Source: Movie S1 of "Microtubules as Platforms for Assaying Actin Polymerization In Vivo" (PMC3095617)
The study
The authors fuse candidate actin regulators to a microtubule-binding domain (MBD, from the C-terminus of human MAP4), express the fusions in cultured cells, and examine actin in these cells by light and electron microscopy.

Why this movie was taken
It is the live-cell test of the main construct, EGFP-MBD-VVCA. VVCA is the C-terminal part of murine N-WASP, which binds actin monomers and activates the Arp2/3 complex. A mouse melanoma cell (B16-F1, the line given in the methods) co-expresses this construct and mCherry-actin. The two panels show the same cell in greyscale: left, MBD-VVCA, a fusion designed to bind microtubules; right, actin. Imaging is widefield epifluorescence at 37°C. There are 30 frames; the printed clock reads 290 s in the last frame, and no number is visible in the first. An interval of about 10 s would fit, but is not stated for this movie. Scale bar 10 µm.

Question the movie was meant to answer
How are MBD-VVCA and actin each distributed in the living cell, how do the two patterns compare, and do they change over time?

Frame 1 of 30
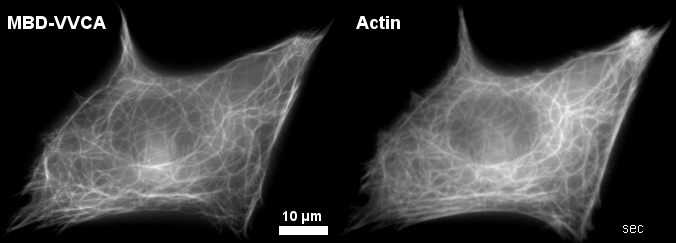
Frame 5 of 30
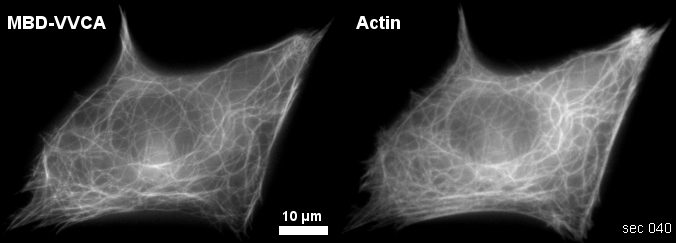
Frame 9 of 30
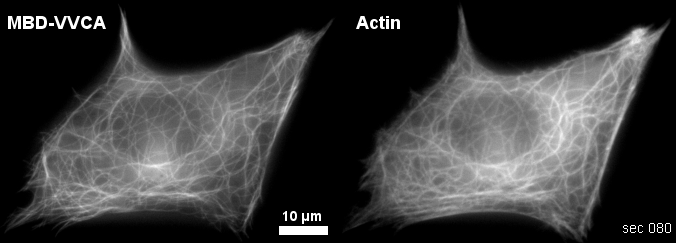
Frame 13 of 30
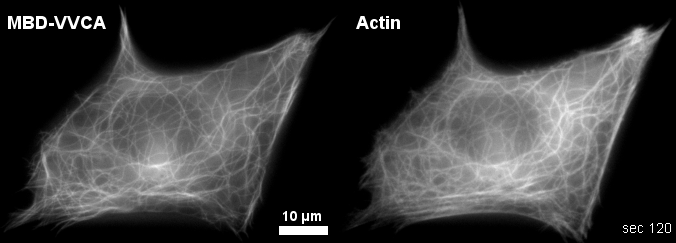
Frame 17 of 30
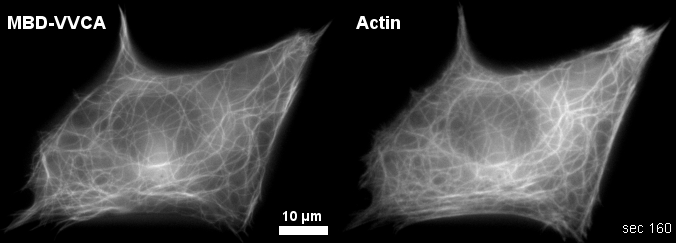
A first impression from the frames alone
The shared network has a foam-like layout: fibres meet at nodes and kink there, with rounded open meshes between. In the actin close-ups many fibres do not simply cross. They appear to join side by side, run together and split at Y-shaped nodes, with bends at the nodes and rounded meshes of about 2-4 µm. Independent stiff microtubules usually cross in projection without bending at the crossing. Inference: actin on neighbouring tracks crosslinks or zips them, so adhesion along shared stretches is balanced by bending stiffness, giving a mechanically coupled microtubule-actin composite. This would also explain the long-lived tight curves.

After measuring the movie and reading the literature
Actin-coated microtubule mesh: still, but not foam
In two cells where actin is made to grow on microtubules, the fibres look joined into a rounded mesh and hardly move, but the counts of Y-shaped junctions were no higher than in three control cells, and whether actin really glues the fibres together was not tested.

The claim needs more Y-shaped joins and kinks than in cells without microtubule-bound actin. That test did not favour it. Over two MBD-VVCA cells 102 of 606 nodes were Y-shaped (17%; 32 of 224 in the named region); over three control cells, 76 of 485 (16%). Mesh size and strong curvature also overlap. The tests that would show cause, removing actin acutely or imaging actin at the nodes, cannot be run on these files.

The look itself is there. Fibres meet at bright nodes around open meshes in both channels, again in Movie S2, and uncommented in several figures.

How strong is the negative result? Simulated foam gives 31-53% Y-nodes and rounder meshes, so a mainly foam-like layout is unlikely. But when I simulated fibres that zip along one another, even half zipped gave 13-14%, against 10% unzipped; only full zipping stood out, at 26%. So the count speaks against foam, not against zipping at some nodes. Bends at nodes, median curvature and mesh roundness lean slightly the predicted way; with two cells against three this is weak.

Two results keep the idea open. Beside the lens-shaped loop, two fibres drew together in both channels, most near the node (1.45 to 0.94 um) and hardly at all farther away. That resembles zipping, but it is one event and passive bowing would look similar. And the pattern barely changes: after 100 s, small patches still match at 0.87-0.93 in both MBD-VVCA cells and at 0.54-0.58 in all three controls, near chance, even when patches may shift by 3 um. The paper already reports slower microtubules and lost lamellipodia; the control cells reshape, so stillness does not prove links. A coated microtubule can still shrink freely (Fig. S4).

The electron micrographs, from one cell, show a disordered actin cloud with filaments leaving the microtubule's side. That makes glue possible; it does not show actin joining two microtubules at a node. The nearest known result is zippering of purified actin and microtubules by tau. What would be new is the same outcome from nucleated actin in a living cell.

Seen: nodes, meshes, stillness, one closing pair. Untested: adhesion, bridges, force balance. My best account is overlap in a crowded, curved, still array, with some real joins possible; actin as the glue, a little better than one in four.

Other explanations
1. Actin crosslinks or entangles neighbouring microtubules at some nodes (the reader's idea), ~30%. For: electron micrographs of one cell show a disordered actin cloud with filaments leaving the microtubule's side, and dark cables meeting (Fig. 3C,D); persistence; graded closure near the lens. Against: no excess of Y-nodes; actin half-time 16 s, so links must renew; no image of actin bridging two microtubules at a node was seen.
2. Bundling by the MAP4 part or ordinary microtubule bundling without actin, ~15%. For: fibres merge in MBD-only cells (Fig. S1B), equal Y-share. Against: control Y-share does not exceed random overlap by much (14-16% vs 10-15%).
3. Static cell shape and lost lamellipodia confine and still the array without links, ~10% as sole cause. For: control cells move and reshape. Against: control tiles lose their pattern even when allowed to shift 3 um, although turnover or deformation of the array would do the same.

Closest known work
PMC4421749 (opened, passages): nearest. Tau joins purified microtubules and actin, with zippering events, hybrid bundles and actin bundles that bend microtubules. Same: actin-microtubule adhesion and zippering. Left as new, if true: the same outcome from Arp2/3 actin nucleated on microtubules in living cells, joining neighbouring microtubules.
PMC3095617 (source, opened): same material; no layout analysis.
Abstracts only: PMC12402178 (anillin crosslinks both polymers), PMC6731314 (mechanics of crosslinked composites), PMC13308056 (preprint, capillary bundling of microtubules by condensates).

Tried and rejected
Fixed contrast threshold: loses fibres in high-background MBD-VVCA cells; replaced by density matching. Foam simulation crashed in a check, redone in a check. My first verdict, that the Y-joins are simply an imaging artefact, was withdrawn after the zip simulation showed the count has little power. Actin-channel junctions (Y 0.32, ~17 nodes per frame) not used: low contrast and no fibre-actin control. Drift as the cause of the lens change rejected.

